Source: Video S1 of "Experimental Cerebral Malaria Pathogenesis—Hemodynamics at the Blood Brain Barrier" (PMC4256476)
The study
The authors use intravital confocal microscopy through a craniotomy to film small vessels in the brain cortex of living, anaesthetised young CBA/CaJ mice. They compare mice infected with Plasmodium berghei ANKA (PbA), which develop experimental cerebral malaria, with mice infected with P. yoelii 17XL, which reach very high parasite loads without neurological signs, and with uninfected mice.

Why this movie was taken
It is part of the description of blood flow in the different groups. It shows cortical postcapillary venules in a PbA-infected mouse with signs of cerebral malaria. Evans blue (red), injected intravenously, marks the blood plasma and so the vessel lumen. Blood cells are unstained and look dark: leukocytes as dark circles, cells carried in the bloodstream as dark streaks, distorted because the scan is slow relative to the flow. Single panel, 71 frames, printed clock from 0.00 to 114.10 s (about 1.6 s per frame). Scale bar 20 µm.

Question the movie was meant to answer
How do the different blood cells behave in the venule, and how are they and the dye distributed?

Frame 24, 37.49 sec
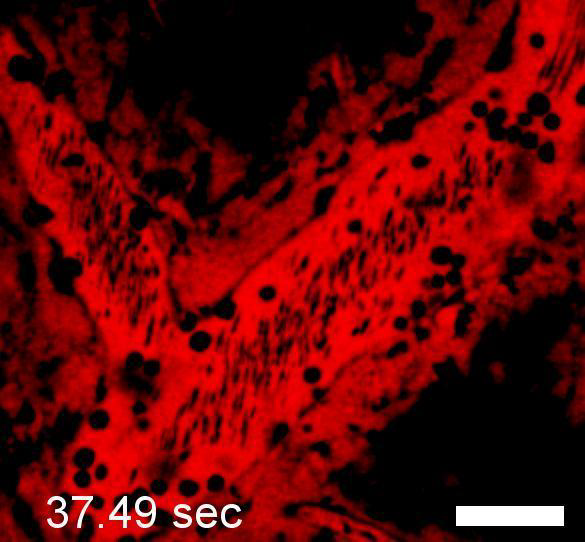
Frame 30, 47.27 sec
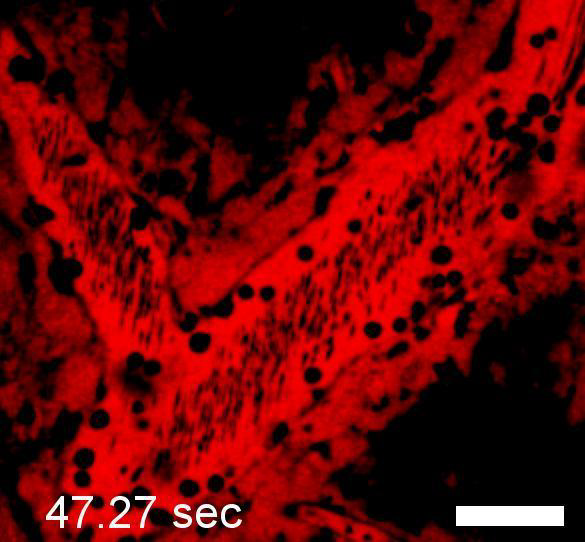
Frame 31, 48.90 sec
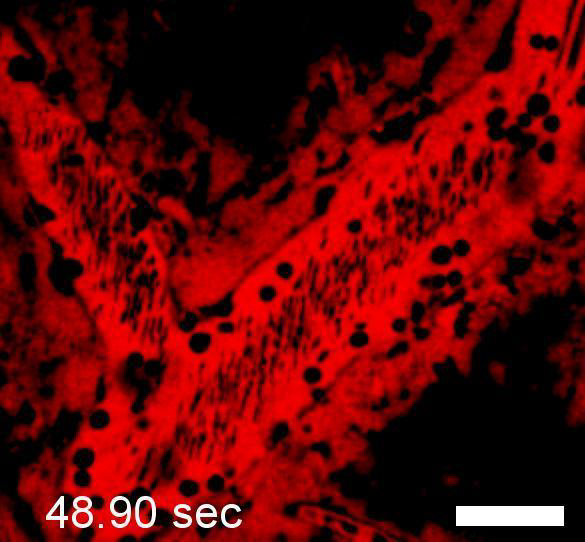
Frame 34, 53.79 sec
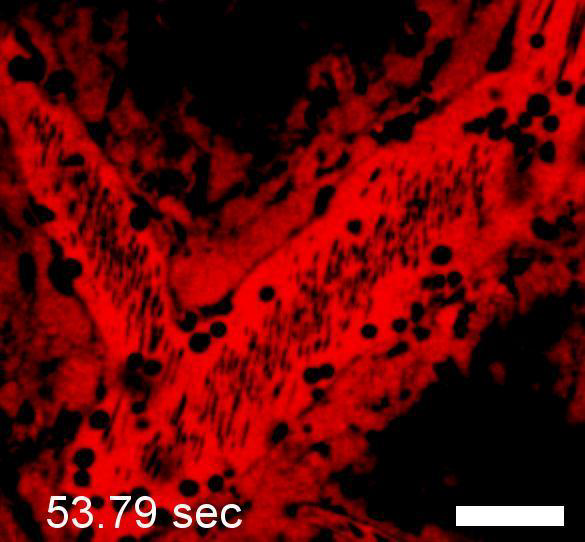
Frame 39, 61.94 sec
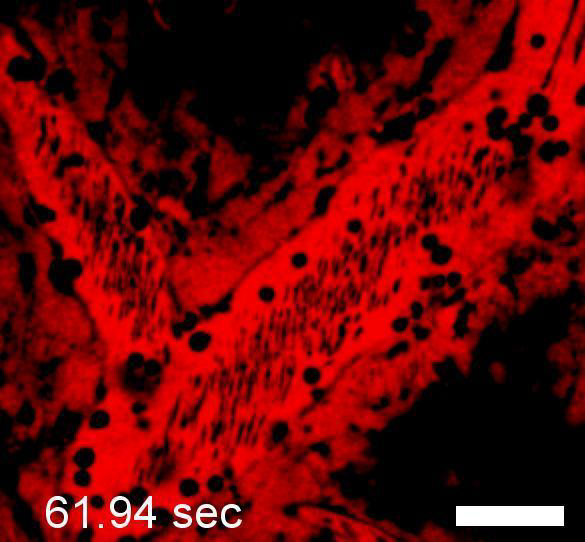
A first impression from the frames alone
A wall-embedded dark body at the junction appears to flatten from a bulge into a thin strip. Seen: from the start to about 39 s a rounded or triangular dark body bulges into the lumen here. From about 42-47 s it is lower and drawn out along the wall. By about 53-62 s it is a thin strip, later a strip with a small rounded remnant. The round neighbour and the main junction cell, only a few micrometres away, keep their shapes, so a whole-field focus shift explains it poorly. Established: arrested leukocytes flatten before or while crossing venular endothelium, and branch points are favoured sites. Inference: this may be a leukocyte spreading or crossing the wall. An endothelial nucleus relaxing, local tilt, or rollers brushing past could also change the outline. The notes treat the junction cells as static and miss this.

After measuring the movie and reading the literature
A wall-attached dark cell shrinks at a venule fork
In a brain venule of one mouse with cerebral malaria, one dark body stuck at a vessel fork slowly sinks from a bulge to a thin strip over about a minute; because the strip does not lengthen and about half of its dark area simply vanishes from the imaged slice, it cannot be said whether it crawled to another depth, crossed the wall or was partly lost to a small plane change.

What cannot be tested comes first: there is no z-stack, no label followed over time and no endothelial marker, so neither the identity of this body nor its route can be shown. It is one body, in one movie, of one mouse.

The reader saw a real change. At the apex where two venule limbs meet, a dark body bulges into the broad limb for 30-40 s and then sinks steadily to a thin strip. Its section is stable at 18.7 +/- 0.4 um2 for 20 frames, passes half at about 73 s and ends near 7 um2; its height falls from about 4.9 to 1.7 um. The reader's window (frames 23-39) holds only the first part. The field does not drift, nothing is spliced and edges stay sharp to frame 61. The main junction cell loses 8%.

The interpretation is weaker. 'Drawn out along the wall' is not what the pixels show: the strip is no longer than the original base, and its aspect ratio rises because height is lost. About half of the dark area of the whole complex leaves the slice (22.3 to 10.6 um2). The rounded 'remnant' was there early as a separate spot. A cell crossing in this plane should appear outside the wall, against bright leaked dye; only a few-pixel gain appears, beside the apex spot.

The best fit, about 50%, is a leukocyte moving along the curved wall to another depth and leaving a wall strip. The paper says cells here crawl, and labelled CD8+ T cells in Video S6 do so. Crossing out of plane stays open at about 18%, because a retreat to a fixed wall line is also what a sinking cell would give.

Evidence against my reading: 5 of 13 control cells lose 28-41% of area, two of them unreliable through merging; tissue texture slowly decorrelates to 0.91-0.96; and 8 of 26 objects in a cruder ranking lost more footprint. A small plane change may therefore contribute. Still, 8 of 13 controls stay within 10% and none approaches the body's 65%.

In five other movies I found no clean repeat. Video S2 has one vanishing wall bulge, confounded by wall movement, and one cell doing the reverse.

The paper does not report the event in the passages searched; its figures of this field are a single frame and minimum projections, which hide shrinkage. Flattening and crossing of lymphocytes are known elsewhere; in this disease T cells lie outside vessels, while monocytes were not seen to cross. What is left as new is slight.

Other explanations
1) Leukocyte crossing the wall, body leaving above or below the slice: about 18%. For: height falls to a fixed wall line, thin strip remains, small outer gain at the apex spot. Against: no cell-sized dark body outside the wall in this plane, no label, faster (about 41 to 100 s) than the 4-7 min for lymphocytes in HEVs.
2) Local tilt or focus creep, alone or added: about 15%. For: 5 of 13 controls shrink 28-41% and tissue texture slowly decorrelates. Against: main junction cell beside it -8%, 8 of 13 within 10%, no control near -65%, edges sharp.
3) Leukocyte flattening in place, spreading only in z: about 12%. For: aspect ratio 1.0 to 4.3. Against: no in-plane lengthening.
4) Endothelial nucleus relaxing, or rollers brushing past: about 5%. Rollers show in single frames (31, 34, 43, 51, 52) as separate bodies; the change runs smoothly over 40 frames. A nucleus cannot be excluded without a label.

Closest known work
Nearest opened: PMC6581778, labelled lymphocytes flatten on and then cross HEVs in 4-7 min. Same kind of shape sequence; lymph node, labelled, faster-resolved.
PMC4102563 (opened): ECM brain vessels, no monocyte extravasation in up to 1.5 h. Same disease; labelled monocytes, crossing not seen.
PMC4643016 (opened): 70.5% of T cells perivascular in ECM meninges, so crossing occurs; the act itself not shown in passages read.
PMC3486917 (opened) and PMC4222339 (opened): same group; leukocyte adhesion and crawling in ECM venules, no single-cell event in passages read.
PMC11196655 (opened): 3D neutrophil diapedesis; only a methods passage returned.
PMC8341626, PMC10503216 (abstracts only): negative-contrast imaging; diapedesis hotspots.
Left as new: only one unlabelled shrinking wall body in one ECM movie; leukocyte crawling, flattening and crossing are all known.

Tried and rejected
Whole-field drift, splice, saturation: absent. Display change: mean brightness rises 29% (87 to 112), corrected by local plasma normalisation. Simple defocus: edge width steady to frame 61. Rollers: single-frame only. In-plane spreading: length constant, area lost. In-plane emergence outside the wall: only a few-pixel gain at the apex spot. Ranking of 26 objects: confounded, and unhelpful to the claim, since 8 rank above. Identity from Fig S2C: no green, marker unnamed, uninformative.

